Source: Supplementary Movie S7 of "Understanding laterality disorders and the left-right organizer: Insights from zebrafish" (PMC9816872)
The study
A review of human laterality disorders and of how the left-right organizer forms and works, mainly in zebrafish. The zebrafish organizer is Kupffer's vesicle (KV), a transient structure in the tailbud made of a single layer of ciliated epithelial cells around a fluid-filled lumen.

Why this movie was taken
It illustrates one stage in the development of KV, between the 4- and 6-somite stages. It is live timelapse imaging of a double transgenic embryo; no treatment is mentioned. Tg(sox17:DsRed) labels KV cells (red); TgBAC(cdh2:cdh2-sfGFP-TagRFP,crybb1:ECFP) labels Cadherin2 at cell-cell junctions (green). Single panel, anterior at top and posterior at bottom, as labelled. The movie was edited to keep KV centred at each timepoint, so its movement through the embryo is not shown. The printed clock (hours:minutes:seconds) runs from 00:00:00 to 01:10:00 over 17 frames; no scale bar is visible.

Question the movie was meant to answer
What do the cells around the KV lumen do during this period, and how do cells at different positions around it compare?

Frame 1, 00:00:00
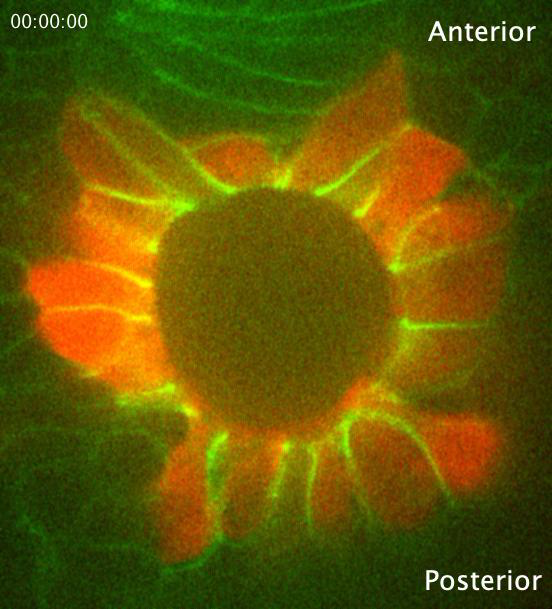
Kupffer's vesicle is already an inflated epithelial sac here, and the question is how its wall cells remodel over the next hour. In earlier work, it forms from dorsal forerunner cells, which polarise with their apical faces inward, pump ions and water into a central lumen, and extend motile cilia into it. The cilia drive the fluid flow that sets left and right. In 3D measurements of single cells, both poles shorten as the lumen grows, but between 4 and 6 somites posterior cells shorten sharply, widen and lose volume, while anterior cells keep their width and gain volume (PMC5800858). Anterior cells end up columnar and tightly packed, which crowds the cilia there and is needed for the flow. Cilia and flow are not labelled here.

At the start, that difference is not obvious: DsRed-filled cells at both poles are elongated and radiate from a nearly round lumen, some tapering toward it. Cadherin2 marks their lateral contacts and is often brightest near the lumen, consistent with strong adhesion close to the apical surface, where cells must hold together around the fluid; these cells also carry E-cadherin (PMC5800858), which is not seen here. DsRed level varies between cells, so brightness should not be read as cell state. At one posterolateral corner, an unlabelled region indents the rosette and only a thin strip of KV cell borders the lumen. Anteriorly, the arched Cadherin2 contacts probably belong to stacked notochord cells, which may constrain the vesicle on that side.

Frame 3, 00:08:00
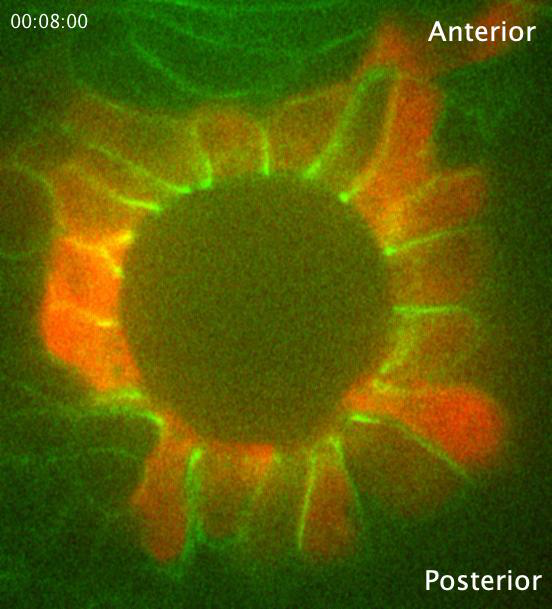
The lumen is expanding, and the lateral wall cells are yielding most. Its diameter grows by roughly an eighth in eight minutes, while the strongly DsRed-labelled cells on one side lose over a third of their apical-to-basal height, with a smaller loss on the opposite side. Continued ion and water secretion probably raises the pressure, stretching apical surfaces as cells redistribute their volume sideways; a drifting optical section could exaggerate this. Cadherin2 contacts still reach the lumen edge, so adhesion appears to hold as the wall stretches.

Anterior cells do not flatten in the same way: the short midline cell now stands taller, and a slender, weakly labelled cell is clear beside it, though it may have entered the section. Posterior cells remain tall, so posterior flattening is not yet evident. The DsRed-positive cells appearing anterior to the vesicle are probably endoderm, which also expresses sox17.

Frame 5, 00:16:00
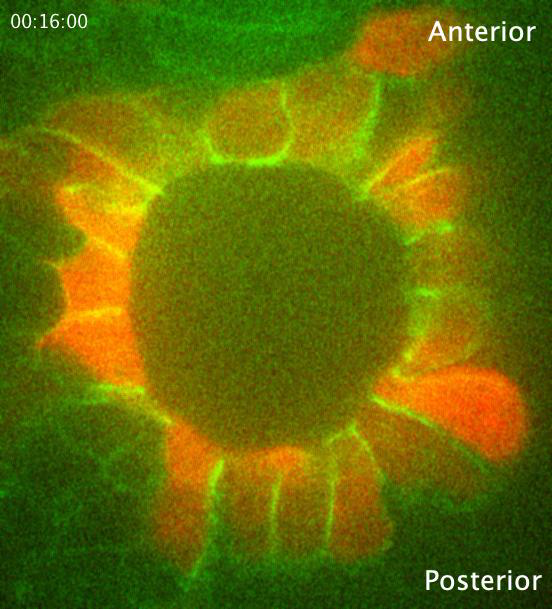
Lumen expansion has slowed to about 5% in diameter, and the strongly DsRed-labelled side wall has almost stopped thinning with it, so here wall height and inflation still go together. That wall keeps its average height within a few per cent but changes shape: its outer surface becomes scalloped, with the middle of each cell thinner and points protruding where neighbours meet. Surrounding tissue may be pressing inward between these anchored corners, or the cells may be pulling on their basal contacts.

On the weakly labelled side, two Cadherin2 contacts shrink to little more than half their visible length, yet the DsRed-filled wall there loses much less height. The contacts have therefore probably tilted or partly left the section, and cell shortening is uncertain.

Posterior cells stay tall and columnar, and the club-shaped posterolateral cell keeps its length while its neck broadens. Posterior flattening therefore still lags behind the sides.

Anteriorly, the midline cell becomes larger and rounder, with Cadherin2 now along its lumen-facing edge, and the slender neighbour dissolves into diffuse signal. An obliquely cut contact would explain both, so the apparent height gain noted earlier is weak evidence for anterior elongation.

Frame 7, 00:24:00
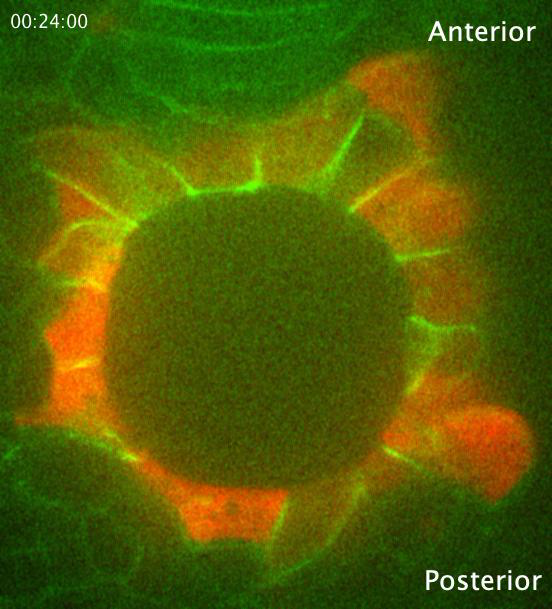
Posterior cells are now joining the flattening, as the vesicle moves toward the shape expected from earlier work. A strongly DsRed-labelled cell first spreads a thin apical sheet under its neighbours' tips, then occupies much of the posterior lumen border, at less than half the height of the earlier columns. Lumen diameter grows only about 9%, too little to explain this by stretch alone. The cell may redistribute its volume sideways, helped by the tissue indenting beside it, or lose volume, as posterior cells do between 4 and 6 somites in other work (PMC5800858). However, four posterior profiles become about two, so cells have also left the section or rearranged, and part of the height loss may come from a different cut.

The strongly labelled lateral wall also thins again, by over a quarter. A shell of constant cell volume would lose only about a sixth for this inflation, so these cells have probably spread, shrunk or partly left the section as well as stretched. Opposite them, one shortened Cadherin2 contact is nearly full length again, so its earlier loss was probably a sectioning effect, but the other remains at little more than half. The club-shaped posterolateral cell remains long. Anterior cells show no convincing elongation: the midline cell keeps its lumen-facing width but looks shorter beneath the arched, probable notochord contacts.

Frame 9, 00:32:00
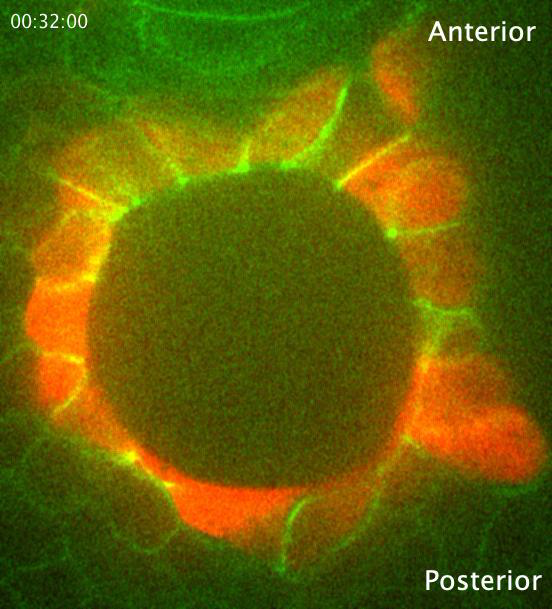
The vesicle is expanding again, by about 5% in diameter and mostly in the second half of the interval, but its strongly DsRed-labelled lateral wall is no longer thinning. That wall first holds its height and then looks about a sixth taller, while its basal surface changes from scalloped to outwardly bulging. A curved Cadherin2 contact now separates a bulging basal profile from a strip of cell along the lumen, so overlapping cells probably account for the extra height. Inward pressure or basal pulling may also have eased; either way, the scalloping did not persist.

Posteriorly, the strongly labelled cell tapers into a thin apical sheet that reaches farther beneath its weakly labelled neighbour, giving a squamous-like lining along the lumen. Its cell body remains thick, and overlap with another cell in depth could contribute. The club-shaped posterolateral cell still resists flattening.

Anteriorly, one paramedian Cadherin2 contact lengthens by about a quarter, a tentative sign of elongation, but the midline contact lengthens and then shortens again, probably through changing section depth. Bright Cadherin2 spots at the lumen-facing corners suggest that apical adhesion persists as the lumen grows.

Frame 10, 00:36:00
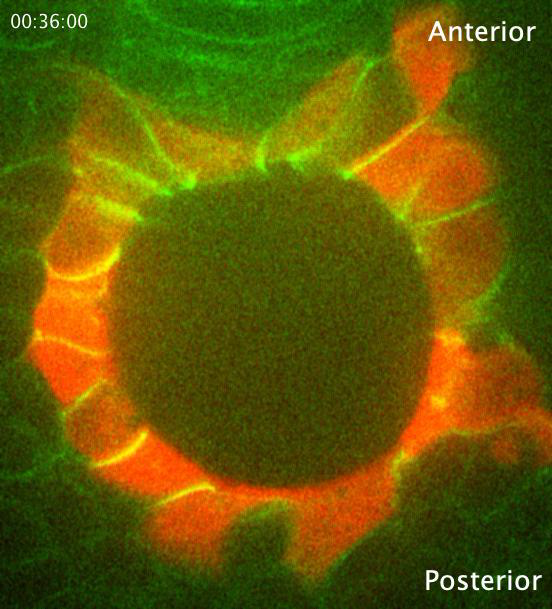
The vesicle is holding its size while the posterior half of its wall changes profile abruptly. Lumen diameter stays within about 2%, so this is unlikely to be a response to new inflation. Posterior and posterolateral cells are replaced by differently shaped profiles in four minutes, whereas several anterolateral cells stay recognisable. The section has probably tilted or shifted to a different plane, mostly posteriorly, and real remodelling is hard to separate from that.

Posterolaterally, the club's outer bulb is gone, leaving a strongly DsRed-labelled wedge flattened along the lumen with a dimmer rounded body behind it. The "club" that seemed to resist flattening was therefore probably overlapping cells. At the posterior pole, unlabelled tissue notches the wall between two DsRed-filled lobes, bridged by a thin apical layer, while a thicker cell occupies the formerly thin stretch beside them.

Anteriorly, one paramedian Cadherin2 contact nearly doubles in length and another gains about 15%, which fits anterior elongation. The strongly labelled lateral wall also looks about a fifth taller, however, so the gain is not specifically anterior and may come from the new cut.

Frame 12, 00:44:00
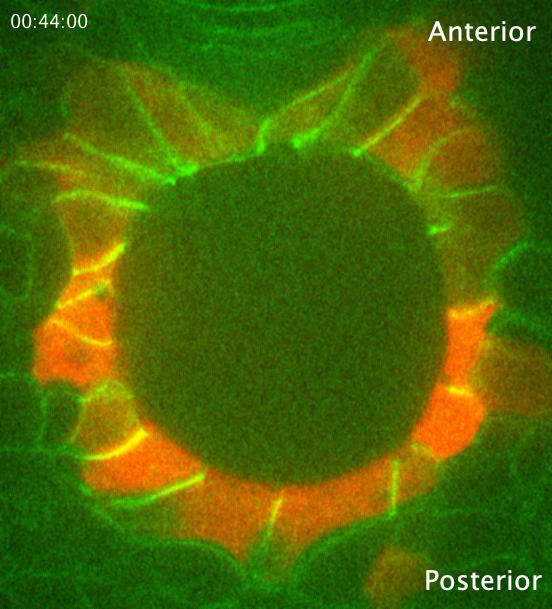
The vesicle's two poles now differ clearly in cell shape, the arrangement expected if cilia are to be crowded anteriorly. Anterior and anterolateral cells stand tall, and on one side several Cadherin2 contacts fan out from closely spaced points at the lumen. Two of the lower ones lengthen by roughly 30–60%, but the longest contact shrinks to about half and then returns to nearly its former length, so changing section depth may account for much of this. Their counterparts opposite barely change. Narrow apical ends would fit constriction or crowding, but myosin is not labelled.

Posterior cells now form a broad, low wall. A short Cadherin2 contact first appears above the tissue notch, then deepens as the notch fills, showing that the earlier "bridge" was probably where two neighbouring cells met. Likewise, a contact now divides the posterolateral wedge into two cells, the more posterior one plumper. Continuing flattening here is therefore unproven. The strongly labelled lateral wall on the other side loses about a fifth of its height.

The lumen grows by only 2–3%, and not in the second half, so inflation does not explain the contrast between poles. Cadherin2 signal rises even inside the lumen, so its overall brightening does not indicate stronger adhesion.

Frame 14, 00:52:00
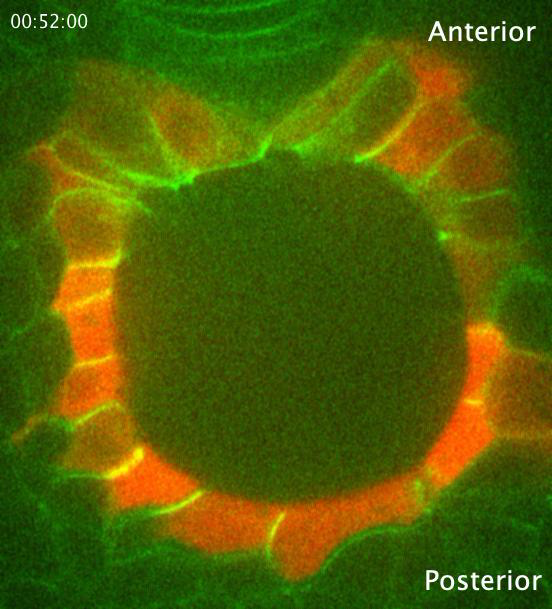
Flattening is now well supported in the posterolateral wall on one side, and it comes mostly as the lumen swells. There, the plump, strongly DsRed-labelled cell lengthens along the lumen by about a quarter, roughly two-thirds of it in the second half, and all of its thinning, by about a fifth, also comes then. The neighbouring posterior cell spreads about a quarter farther, again in the second half. The Cadherin2 contact at its lateral end shortens in both halves, by about half overall, which is harder to blame on a single shift of section. The small, weakly labelled cell between them narrows to a sliver, either squeezed or sinking out of the section.

The lumen hardly changes at first, then its diameter grows by about 6%. Because lengthening, thinning and inflation coincide, stretch by rising pressure is a sufficient explanation for much of this; the slight lengthening beforehand is close to measurement error. Opposite, lateral contacts straighten into a ladder and the wall shortens modestly.

Anterior cells stay tall, and one clear contact keeps its length. On the fanned side, a formerly long contact is now visible only in part, so elongation there remains doubtful. The growing difference between poles comes mainly from posterior and lateral flattening.

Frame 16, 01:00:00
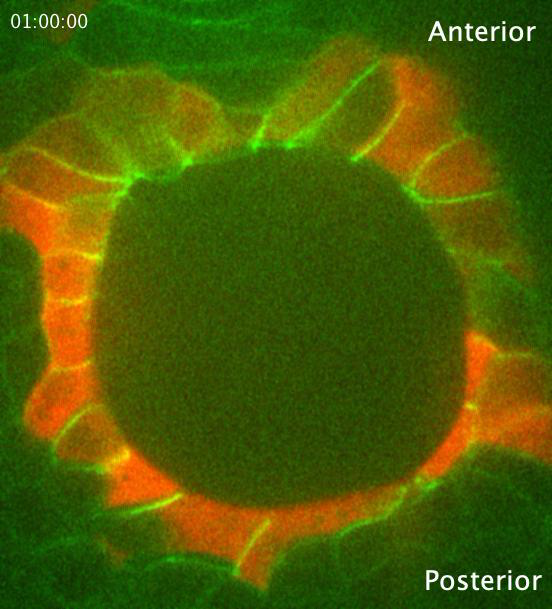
The vesicle swells a little and then holds, while several wall profiles change abruptly at once, so the thin posterolateral wall now seen is probably partly a different cut. The strongly DsRed-labelled posterolateral cell loses about 40% of its thickness over the two halves, and the posterior cell's lateral arm thins by a similar amount, giving an almost squamous lining. The Cadherin2 contact between them turns from nearly radial to oblique, as if their edges now overlap. However, in the first four minutes a bright DsRed-filled body also appears behind this cell, and lateral contacts on the opposite side briefly vanish. Neither cell lengthens enough along the lumen to account for the lost thickness, so a shifted section or overlapping edges fit better than thinning alone.

The lumen grows by about 5% in the first half, then holds, which would stretch the wall only modestly. The opposite lateral wall keeps almost all its height, and its contacts return, so those cells did not merge. The posterior midline keel also persists.

Anteriorly, the longest clear contact is nearly unchanged. Anterolateral contacts now converge on Cadherin2-rich lumen corners on both sides, making the fan less one-sided. Wedge-shaped cells like these could pack cilia closely, although cilia remain unseen.

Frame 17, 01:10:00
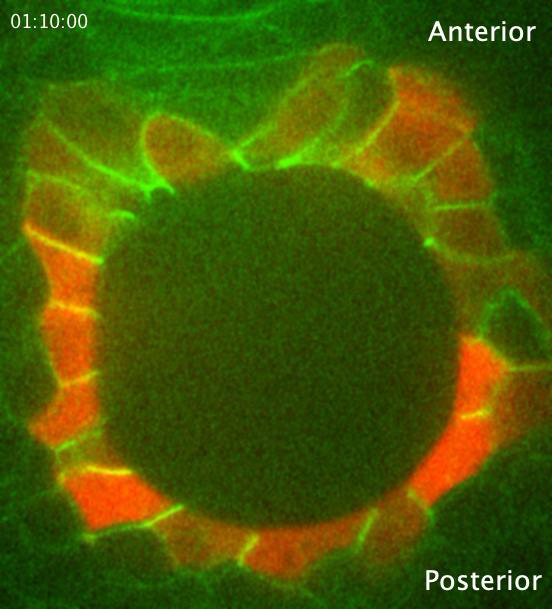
The vesicle ends the movie with tall anterior cells over a lower posterior wall, and inflation has paused: over these ten minutes the lumen narrows slightly while keeping its anterior–posterior length. The strongly DsRed-labelled posterolateral cell is about twice as thick as before with almost the same length along the lumen, and a weakly labelled cell now separates it from the posterior cell. A cell is unlikely to double its profile by recoil from so small a change in the lumen, so the thin lining was probably an oblique slice through overlapping edges.

At the posterior pole, the keel is gone and the Cadherin2 contact beside it is about half as long, leaving low, broad cells. Lateral cells opposite keep their height, while the weakly labelled cell below them narrows again to a sliver.

Anterior and anterolateral cells stand about twice as tall as posterior ones, with contacts still converging on Cadherin2-rich lumen corners. Over the hour, the strongly labelled lateral wall has lost about 60% of its height and the posterior wall about half, whereas the anterolateral shoulders are as tall as at the start. Regional asymmetry therefore arises more convincingly from posterior and lateral shortening than from anterior elongation. Its effect on cilia and flow remains inferred from other work.

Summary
Kupffer's vesicle is a pressurised epithelial sac whose wall cells keep Cadherin2 contacts while changing shape around a growing lumen. Ion and water secretion probably drives growth; in other work, anterior crowding of motile cilia is needed for the flow that sets left and right. Between 00:00 and 01:10 the lumen diameter grew by roughly half, fastest in the first eight minutes (about 14%) and around 00:48–00:56 (about 12%), with near pauses between and at the end.

At 00:00 cells were elongated almost all the way round. One strongly DsRed-labelled lateral wall lost a third of its height by 00:08, held until 00:16 as expansion slowed, then thinned again by 00:24. Posterior cells began to lower by about 00:24 and, after an abrupt, probably section-related change in the posterior half at 00:36, formed a broad, low wall. The poles clearly differed by 00:44. Posterolateral cells spread along the lumen as it swelled around 00:52; a near-squamous appearance at 01:00 was probably mostly an oblique cut. By 01:10 anterior cells stood about twice as tall as posterior ones, with contacts still reaching the lumen.

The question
The movie answers the question partly. It shows clearly that position comes to matter: elongated cells surround the lumen at 00:00, whereas by 00:52 and 01:10 tall anterior cells face low, broad posterior and posterolateral cells. Lateral shortening is visible by 00:08, before posterior lowering. Anterior cells mainly keep their height, with contacts converging at the lumen; convincing elongation was not seen. This agrees with 3D measurements in which posterior cells shorten sharply, widen and lose volume between 4 and 6 somites while anterior cells keep their width and gain volume (PMC5800858). Individual cells are harder to follow, because a single plane shows contacts appearing and vanishing, most obviously at 00:36 and 00:56. Apical areas, volumes and neighbour exchanges therefore remain unresolved, and cilia and flow are unlabelled.

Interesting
1. The anterior wall is the exception to simple stretching. A spherical shell of constant cell volume would lose nearly 60% of its thickness for this inflation; the strongly labelled lateral wall lost about 60% and the posterior wall about half, but the anterolateral shoulders lost none. Anterior cells may gain volume, or be crowded or restrained. Stretch is not the only possible cause elsewhere: in other work the asymmetry forms even when the lumen fails to grow (PMC5800858). Moderate to low confidence, from one plane. Test: whole-vesicle 3D volumes with and without a leaky lumen.

2. Surrounding tissue may shape the wall. Basal surfaces scallop at 00:16, unlabelled tissue notches the posterior wall at 00:36, and Cadherin2-outlined neighbours abut the posterolateral wall at 00:52 and 01:10. They could push, or merely fill space while wall cells pull. Contact is certain, force is not. Test: label all membranes and ablate neighbours or basal contacts, measuring recoil.

3. Cadherin2-rich lumen corners persist anteriorly, especially from 00:44, where cells look wedge-shaped. They could mark tension or constriction that resists stretch, though crowded, overlapping membranes could also look bright. Low confidence. Test: live myosin imaging, junction laser cuts and mosaic Cadherin2 loss.

